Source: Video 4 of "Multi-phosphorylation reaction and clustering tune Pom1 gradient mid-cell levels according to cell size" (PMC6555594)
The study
The authors use single-molecule, confocal and TIRF imaging in living fission yeast (Schizosaccharomyces pombe, rod-shaped cells) to ask how the kinase Pom1 is distributed along the plasma membrane and how this relates to cell size at division. Pom1 was already known to form small clusters at the membrane and to phosphorylate itself.

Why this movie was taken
It is one of a set of fast TIRF movies of Pom1 clusters, here in the mutant Pom1-5A, in which five autophosphorylation sites are changed to alanine. Pom1-5A is tagged with GFP and expressed from its native locus; the white signal is Pom1-5A-GFP close to the coverslip-facing cell cortex, as TIRF excludes the deeper cytoplasm. Single panel, one frame every 100 ms for 8 s, clock printed at top left; the file repeats frames to play in quasi-real time. Small yellow dots are targets placed by the authors on clusters of interest. The thin drawn lines are not explained, but probably trace the cell outline. No scale bar.

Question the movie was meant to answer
How do individual Pom1-5A clusters behave over seconds, in position, brightness and persistence?

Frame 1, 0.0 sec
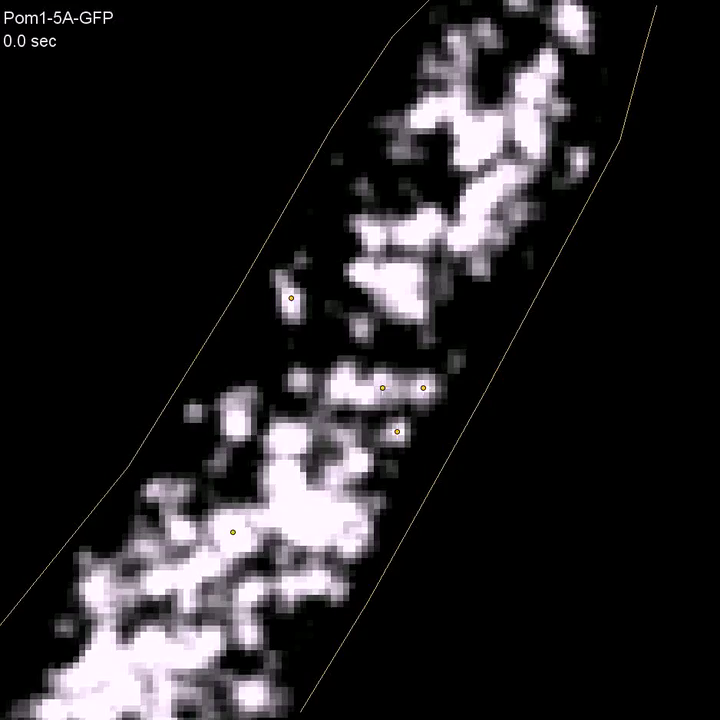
Pom1 is a DYRK-family kinase that fission yeast uses to mark its cell ends. From other work, the pole protein Tea4 brings the phosphatase PP1 to Pom1, and dephosphorylated Pom1 then binds the membrane; as it diffuses, Pom1 phosphorylates itself, also between neighbouring molecules, until it detaches (PMC4547846). A second view is that clusters are pre-formed oligomers that bind and release the cortex as units with little lateral movement, and stay longer when the kinase is dead (PMC6524964). Either way, Pom1 concentrates at the poles and leaves less at mid-cell, where it restrains Cdr2, an activator of mitotic entry. Pom1-5A lacks five autophosphorylation sites, so its clusters should stay on the membrane longer and spread farther from the poles. The movie tests whether they persist, drift or lose molecules over seconds.

At this moment the mutant kinase already occupies much of the cortex in view. It forms broad, merged patches, densest toward one end of the visible stretch, with small separate clusters in the sparser region between, so the membrane is unevenly loaded. Four marked clusters lie in that sparser region, some isolated and one joined to a brighter neighbour; the fifth sits within a large patch. Display saturation hides differences in Pom1 amount inside the patches, and one frame cannot show whether any cluster is stable.

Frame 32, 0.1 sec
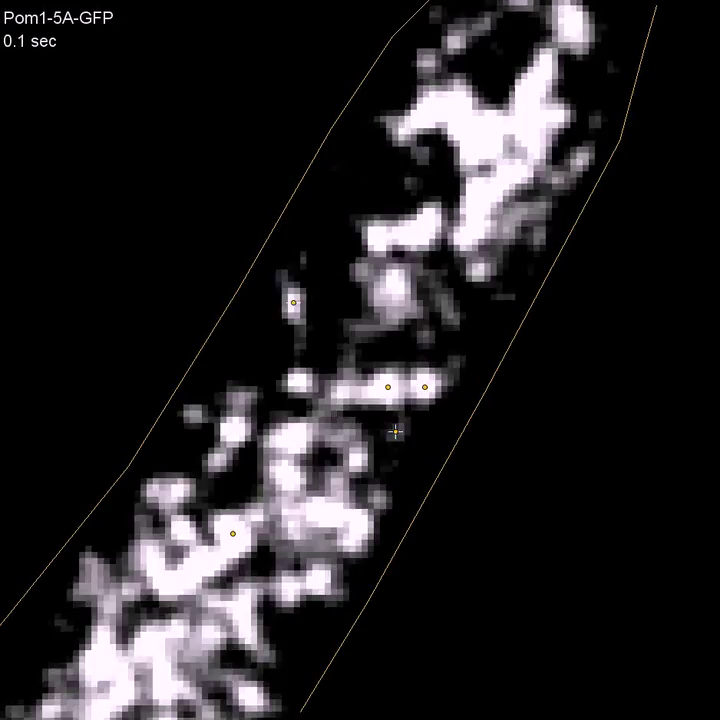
Pom1-5A's local abundance at the cortex changes within 100 ms, but most marked clusters stay where they are. The isolated marked cluster beside the joined pair has lost almost all its signal. The pair persists and brightens, the cluster near the cell side narrows, and the one in the large patch holds its place, all shifting too little to count as clear movement. One broad patch toward the sparser end dims and shrinks, while the large patch near the fifth target now resolves into several bright spots, so it probably consists of closely packed clusters rather than one continuous sheet.

The lost cluster probably held few molecules, which may have detached or dispersed along the membrane; the five mutations need not block all release. GFP blinking or bleaching, or a drop below the display threshold, could look the same. With one interval, noise in these brief exposures could also explain much of the brightness change, so no lifetime can be inferred yet.

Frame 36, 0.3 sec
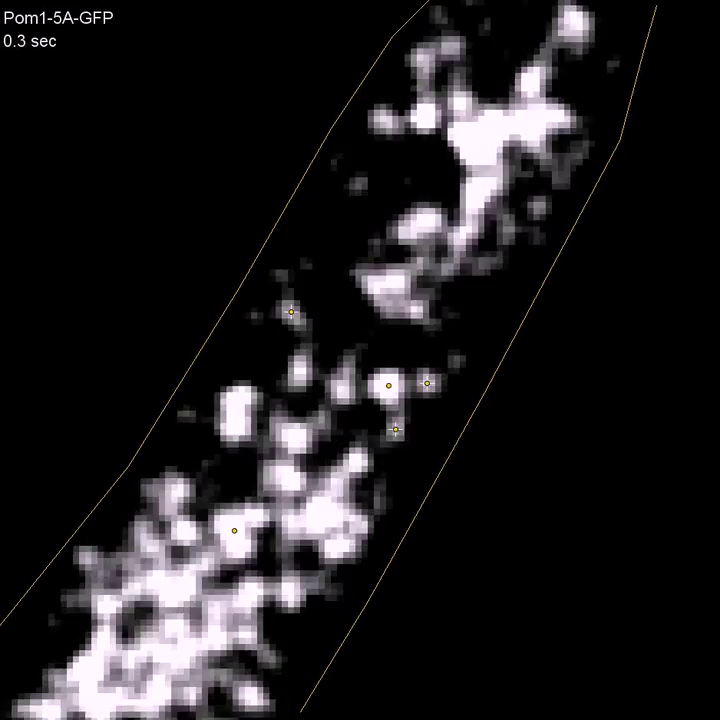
The Pom1-5A clusters hold their places on the cortex while the signal from each rises and falls. The cluster I described as lost was not: it reappears at the same spot by 0.2 s, then dims again without vanishing. A small group of kinase molecules probably stayed bound there, fluctuating around the display threshold through GFP blinking and photon noise, although release and rebinding at one spot cannot be excluded.

The joined pair now diverges, with one cluster still bright and its partner much fainter. The cluster near the cell side also fades, while an unmarked neighbour brightens, so uniform bleaching or a focus shift does not explain the changes. The marked cluster in the large patch persists.

Between the denser zones, merged signal separates into distinct spots, supporting closely packed clusters. The broad patches change outline at each exposure, too erratically to show directed movement or net loss of Pom1.

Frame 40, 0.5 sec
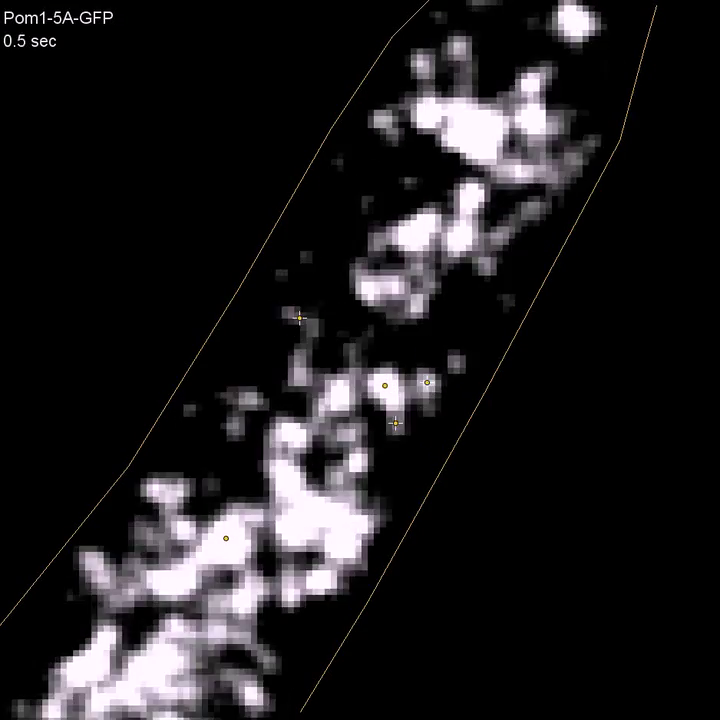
Pom1-5A keeps rearranging locally along the cortex while its overall distribution holds. The clearest loss is in a bright unmarked cluster at the edge of the sparse region: it dims first on one side by 0.4 s, then leaves two faint remnants at the same place by 0.5 s. Because signal falls over two successive intervals without the cluster moving off, it probably sheds or disperses molecules, although GFP blinking or bleaching remains possible. If it is real loss, removing five phosphorylation sites does not make every cluster long-lived.

Its marked neighbours behave differently. The bright cluster and its weaker partner persist, and the cluster that flickered out at 0.1 s stays faint as a dim tail reaches it from the bright one. The lone cluster near the opposite cell side is down to two faint specks, so its apparent shift is unreliable. The fifth target moves slightly toward the dense end as its cluster, briefly bridged to a neighbouring patch at 0.4 s, merges with signal on the other side. This may reflect lateral exchange or redistributed brightness between unresolved clusters rather than true travel.

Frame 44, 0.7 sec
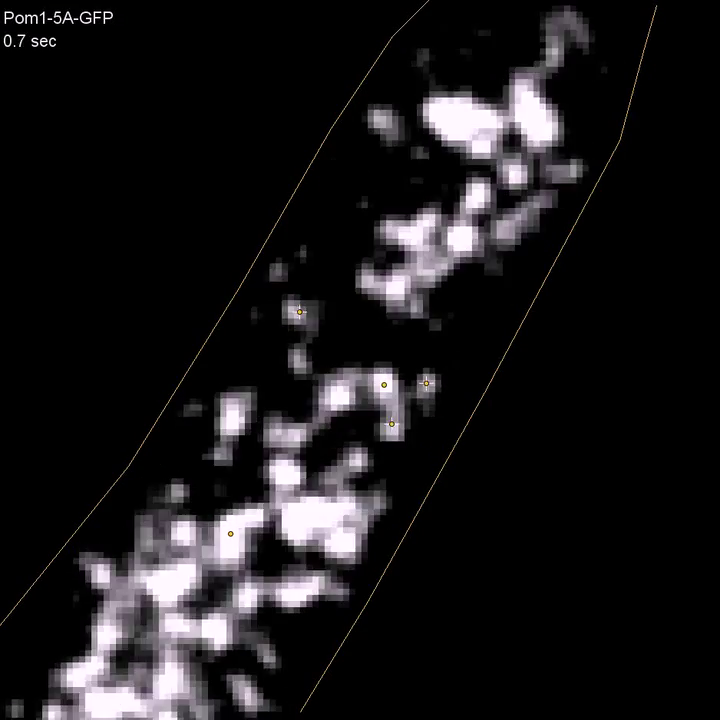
Pom1-5A clusters regain signal as readily as they lose it, so fading over a few hundred milliseconds does not show that they have left the membrane. The unmarked cluster I described as probably shedding molecules is bright again at almost the same place by 0.6 s and stays so at 0.7 s. That weakens the case for real loss: the kinase probably remained there while its GFP signal fluctuated, though molecules arriving from the cytoplasm or neighbouring membrane could also have refilled the site.

Similarly, the marked cluster that flickered out at 0.1 s strengthens by 0.6 s and holds at 0.7 s as the bright cluster beside it shrinks. These two now form a joined pair, while the bright cluster's earlier partner stands alone and dim. The change could be lateral exchange within the pair or independent fluctuation. The cluster near the opposite cell side brightens into a streak at 0.6 s, then gathers back into one spot, and the fifth persists while changing shape.

In the far patch, an unmarked bright cluster collapses to a faint trace by 0.6 s and has not recovered, making it the better candidate for dispersal or release, though two frames cannot settle it.

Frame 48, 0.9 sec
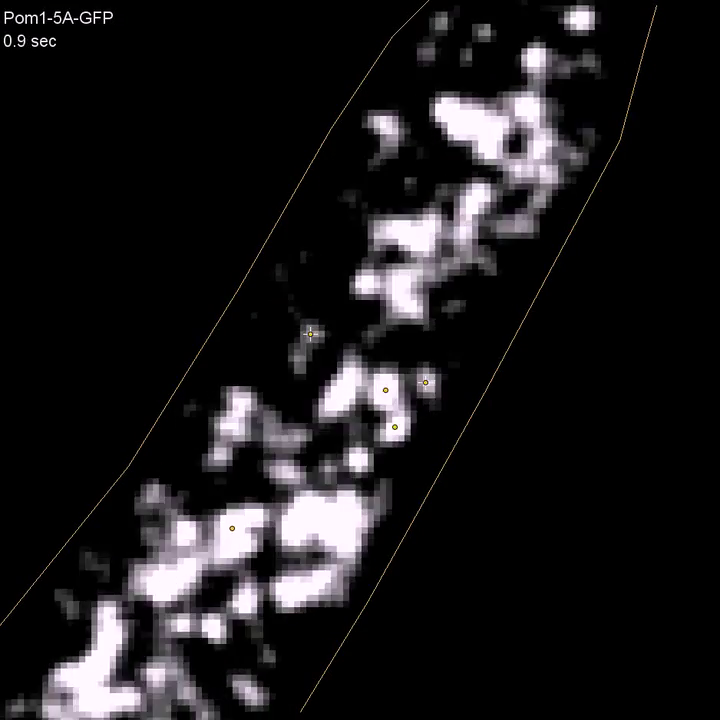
The mutant kinase fades from one marked site here while signal beside it remains. The marked Pom1-5A cluster near the cell side, already weak, is barely visible at 0.8 s and gone from its site by 0.9 s. A faint spot between it and its neighbour toward the dense end carries a target of its own at 0.8 s and is still there at 0.9 s. That stretch was already lit as part of a streak at 0.6 s, so the spot is probably an adjacent binding site rather than a newly formed cluster. Both spots are present at 0.8 s, so this does not look like one cluster moving, although a few molecules could have passed between them. With one empty exposure, the old site could still refill.

Elsewhere Pom1-5A stays anchored. The far-patch cluster I called the better candidate for release is bright again in place by 0.9 s, so its loss was temporary. The isolated cluster beside the joined pair dims, then recovers, and the fifth persists as it broadens. The weak partner in the pair brightens strongly by 0.9 s while the other also enlarges. Exchange within the pair, which I suggested earlier, cannot alone explain both gains; recruitment or fluorescence fluctuation could.

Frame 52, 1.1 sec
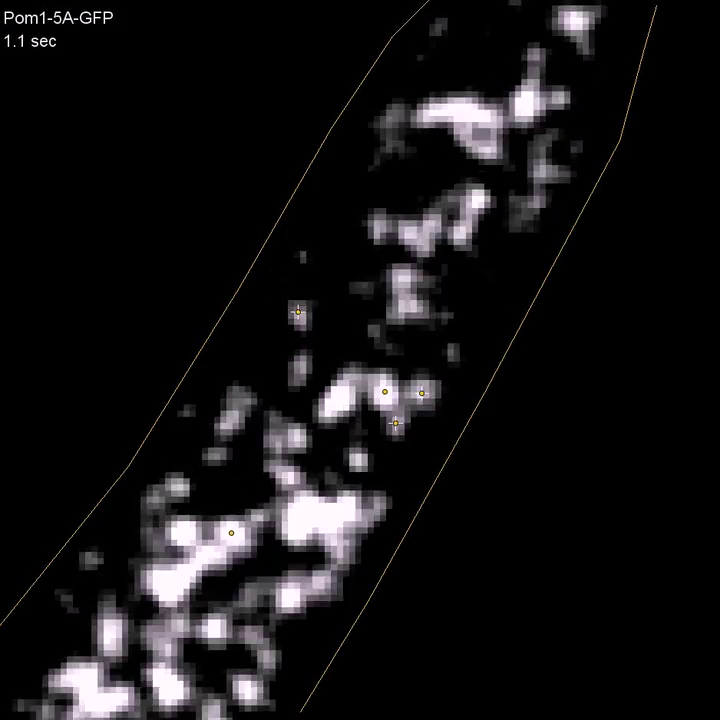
Pom1-5A thins across the far patches, where signal falls through both intervals: the two neighbouring bright clusters break into dimmer spots, one side lobe disappears, and the patch beyond loses much of its brightness along the cell side. Two successive declines across several clusters fit dispersal or release of kinase better than single-frame flicker does. Signal over the whole visible cortex is by now only a little over half its starting level, so GFP bleaching probably contributes too. At the denser end some clusters brighten, so the loss is not uniform.

The marked site near the cell side refills. The faint spot beside it stretches into a streak by 1.0 s, then resolves at 1.1 s into two spots, one back at the site that was empty at 0.9 s, where the target now sits. The emptying therefore reversed within 0.2 s, by rebinding, lateral supply or fluctuation around the display threshold, and the target's jumps are weak evidence for travel.

In the joined pair, the partner that had brightened at 0.9 s fades again, so any recruitment there was short-lived. The other partner dips and recovers in place, and the isolated cluster beside it stays dim. The fifth cluster persists but shrinks.

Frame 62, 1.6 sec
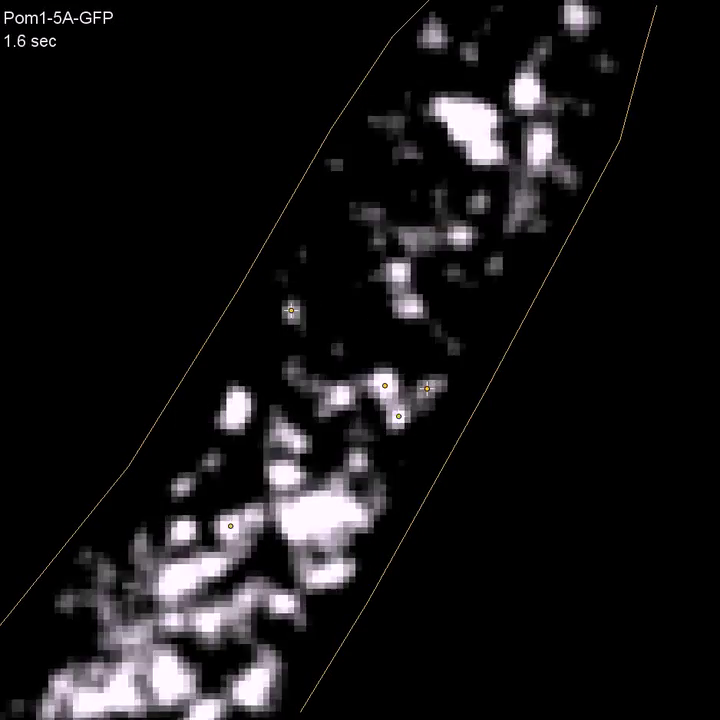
Pom1-5A regains signal at some cortical sites, and keeps it long enough to stand out from flicker. The unmarked cluster at the edge of the sparse region, which flickered at 0.5 s, recovers from a one-exposure dip by 1.2 s and stays bright to 1.6 s, and the far patch regains signal along the cell side over the same exposures. That corrects my reading of lasting loss there. New molecules probably bound from the cytoplasm or arrived along the membrane, though a local change in TIRF depth could contribute. The inner far patch rallies near 1.3 s, then breaks into faint spots by 1.6 s, so it remains a candidate for dispersal.

In the joined pair, the weak partner recovers by 1.3 s and holds while the bright one persists; the isolated cluster beside them fades over the last two exposures. The marked site near the cell side stays occupied, as does the spot next to it toward the dense end, with a faint bridge at 1.4 s, as neighbouring sites sharing kinase or blurred together would show. The targets shift by less than a cluster width while the cluster pattern as a whole does not drift, so these shifts reflect changing cluster shape rather than cell movement or Pom1 travel.

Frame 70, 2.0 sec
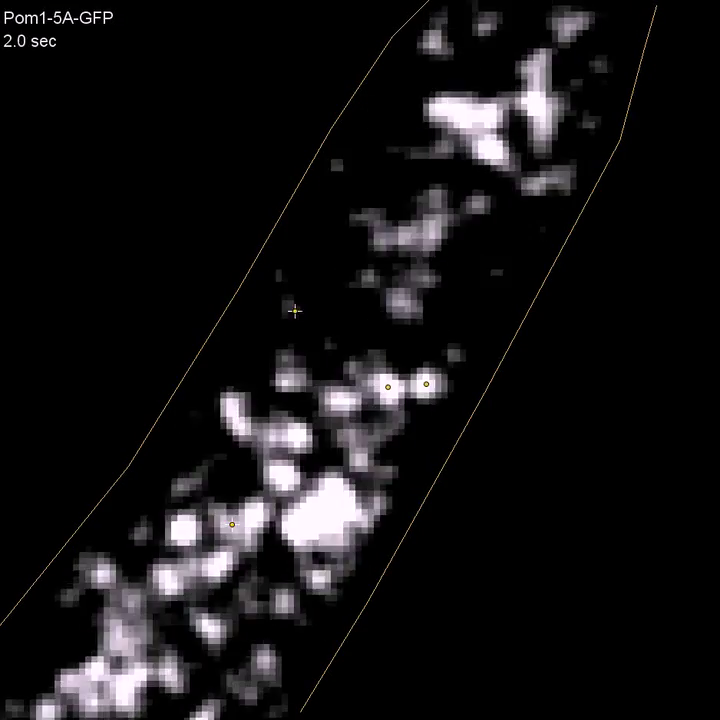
Pom1-5A probably leaves one marked site in this interval. The joined-pair member nearer the dense end, still bright at 1.6 s, is gone as a distinct spot by 1.7 s and has not returned by 2.0 s; only diffuse signal remains nearby. Four dark exposures make blinking of a multi-molecule cluster less likely. The isolated cluster beside the pair rebounds at 1.7 s and stays bright, so its fading was not lasting loss. Kinase might have passed from one to the other, but nothing visibly moves between them, and independent release and recruitment is equally possible.

Toward the dense end, a continuous band breaks into separate spots and a bright cluster beyond it stays dim from 1.7 s, while the large patch persists. This thinning could mean that Pom1-5A still disperses or detaches locally. Bleaching remains a rival explanation, because signal over the visible cortex has fallen to about half and the saturated display would hide an equal loss inside the large patch. The marked cluster near the cell side nearly vanishes and the fifth dims, but only at 2.0 s, too briefly to call release.

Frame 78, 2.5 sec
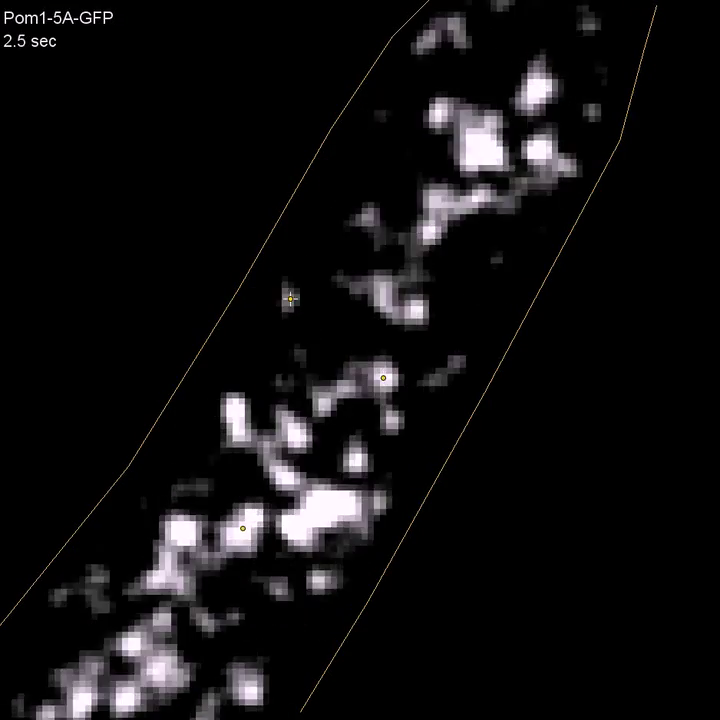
Pom1-5A leaves one site and begins to return to another. Of the two bright marked clusters that sat side by side, the one nearer the cell side weakens at 2.1 s and loses its distinct spot and its target by 2.3 s. A faint neighbour, already present, brightens slightly, and a dim streak reaches back toward the old site by 2.5 s. The kinase probably detached there or thinned below detection; the cluster did not simply move, since both spots were visible beforehand. Its marked companion persists, though less bright. On the companion's dense-end side, where a pair member went dark at 1.7 s, a tail appears at 2.3 s and becomes a separate spot by 2.5 s, so the site I called probably vacated is loading again, from the companion or the cytoplasm.

The two sites that dimmed at 2.0 s were not releasing for good: the marked cluster near the cell side is faintly visible throughout, and the fifth brightens by 2.3 s, briefly joined to a neighbour on the dense-end side. The inner far patch, which I had called a dispersal candidate, also regains signal by 2.5 s, probably through rebinding or lateral supply. Meanwhile the large patch changes shape but persists, so turnover is local rather than uniform.

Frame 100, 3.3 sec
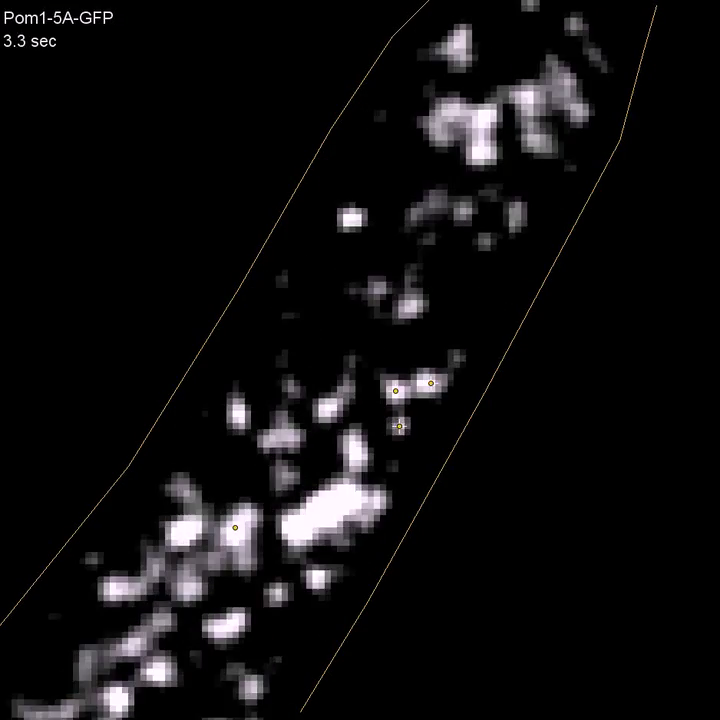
Pom1-5A repopulates two sites I had described as emptied. The dim streak beside the bright marked companion gathers into a spot by 2.6 s and merges with the fading companion around 2.7-2.8 s; from 3.0 s the two sit as separate bright clusters. My earlier reading of detachment was therefore too strong: residual kinase probably stayed there and recruited more molecules from the cytoplasm or its neighbour. The site on the companion's dense-end side, dark from 1.7 s, also becomes a distinct cluster at 3.0 s and carries a target again to 3.3 s. In the sparse region, another faint, irregular cluster becomes compact by 3.0 s and remains bright at 3.3 s, which fits local condensation or recruitment better than one-frame flicker.

Other sites lose kinase. The marked cluster near the cell side almost empties by 2.7 s, with its target displaced onto faint signal nearby, returns weakly at 3.0-3.2 s and is gone by 3.3 s. The inner far patch thins stepwise into faint spots, though it has recovered before. The large patch splits briefly at 3.1 s but rejoins, and the fifth cluster holds its place, so dense accumulations outlast the exchange at their edges.

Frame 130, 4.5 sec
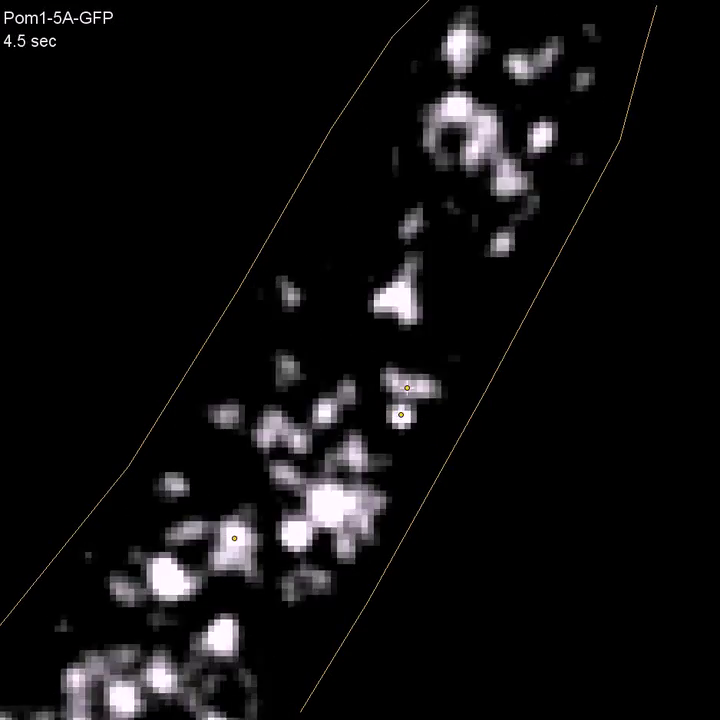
Pom1-5A turnover is clearest here at two unmarked sites in the sparse region, which change in opposite directions. One cluster, modest at 3.4 s, brightens by 3.6 s and apart from a dip at 3.9 s stays enlarged to 4.5 s, probably by recruiting kinase from the cytoplasm or along a faint strand visible beside it. A compact cluster farther along shrinks from 3.6 s and is absent from its site from 4.1 s. This outlasts ordinary flicker, so its kinase probably detached or dispersed despite the five mutations, though bleaching could contribute.

The marked pair fades alternately, then forms a continuous bar carrying one target by 4.5 s, as fusion or unresolved neighbours could. Just toward the dense end, the third marked site becomes a tail of the pair, then a bright spot of its own at 4.5 s; lateral supply is plausible. Across the cell, the emptied marked site near the cell side lights up again from 4.0 s, now without a target, so that spot on the cortex keeps attracting kinase.

The fifth cluster nearly fades at 3.7 s but recovers in place at 3.8 s, when a neighbour gains signal that it then holds. The large patch briefly dims at one lobe but remains in place.

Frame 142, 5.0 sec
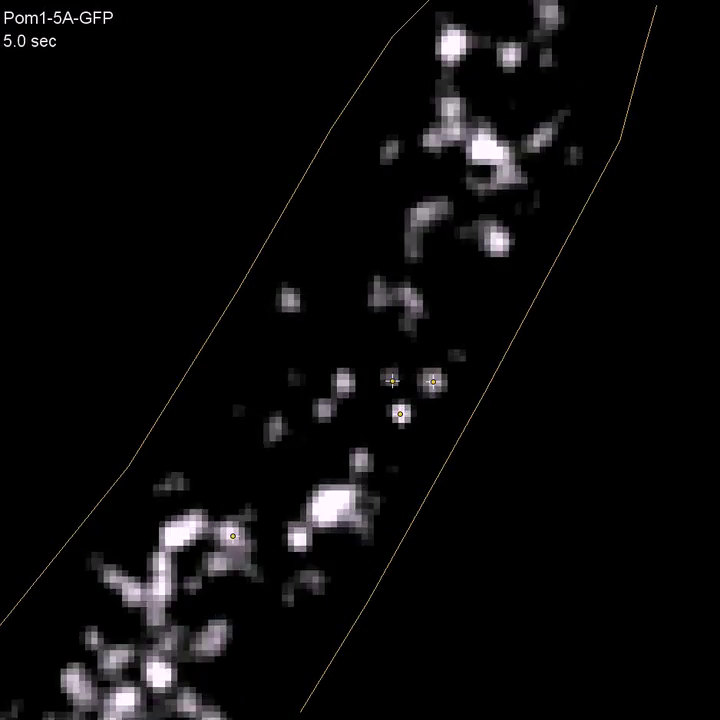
Pom1-5A probably loosens and redistributes near the dense end. One bright, compact cluster holds until 4.7 s, lengthens by 4.8 s and becomes a thin strand by 5.0 s, reaching an adjacent cluster that has stayed bright since 4.8 s. Kinase spreading along the membrane could feed that neighbour, although separate loss and recruitment would look alike.

In the sparse region, the enlarged unmarked cluster dims at 4.6 s, then resolves into two weakening lobes, so the gain I attributed to recruitment was temporary. A small cluster near the opposite cell side fades to a trace by 4.9 s and is nearly gone at 5.0 s, consistent with detachment, dispersal or bleaching.

The marked bar resolves into two spots, each with a target, favouring unresolved neighbours over the fusion I considered. The cluster beside them persists. The fifth weakens from 4.9 s, while the large patch keeps its bright core as its fringe thins.

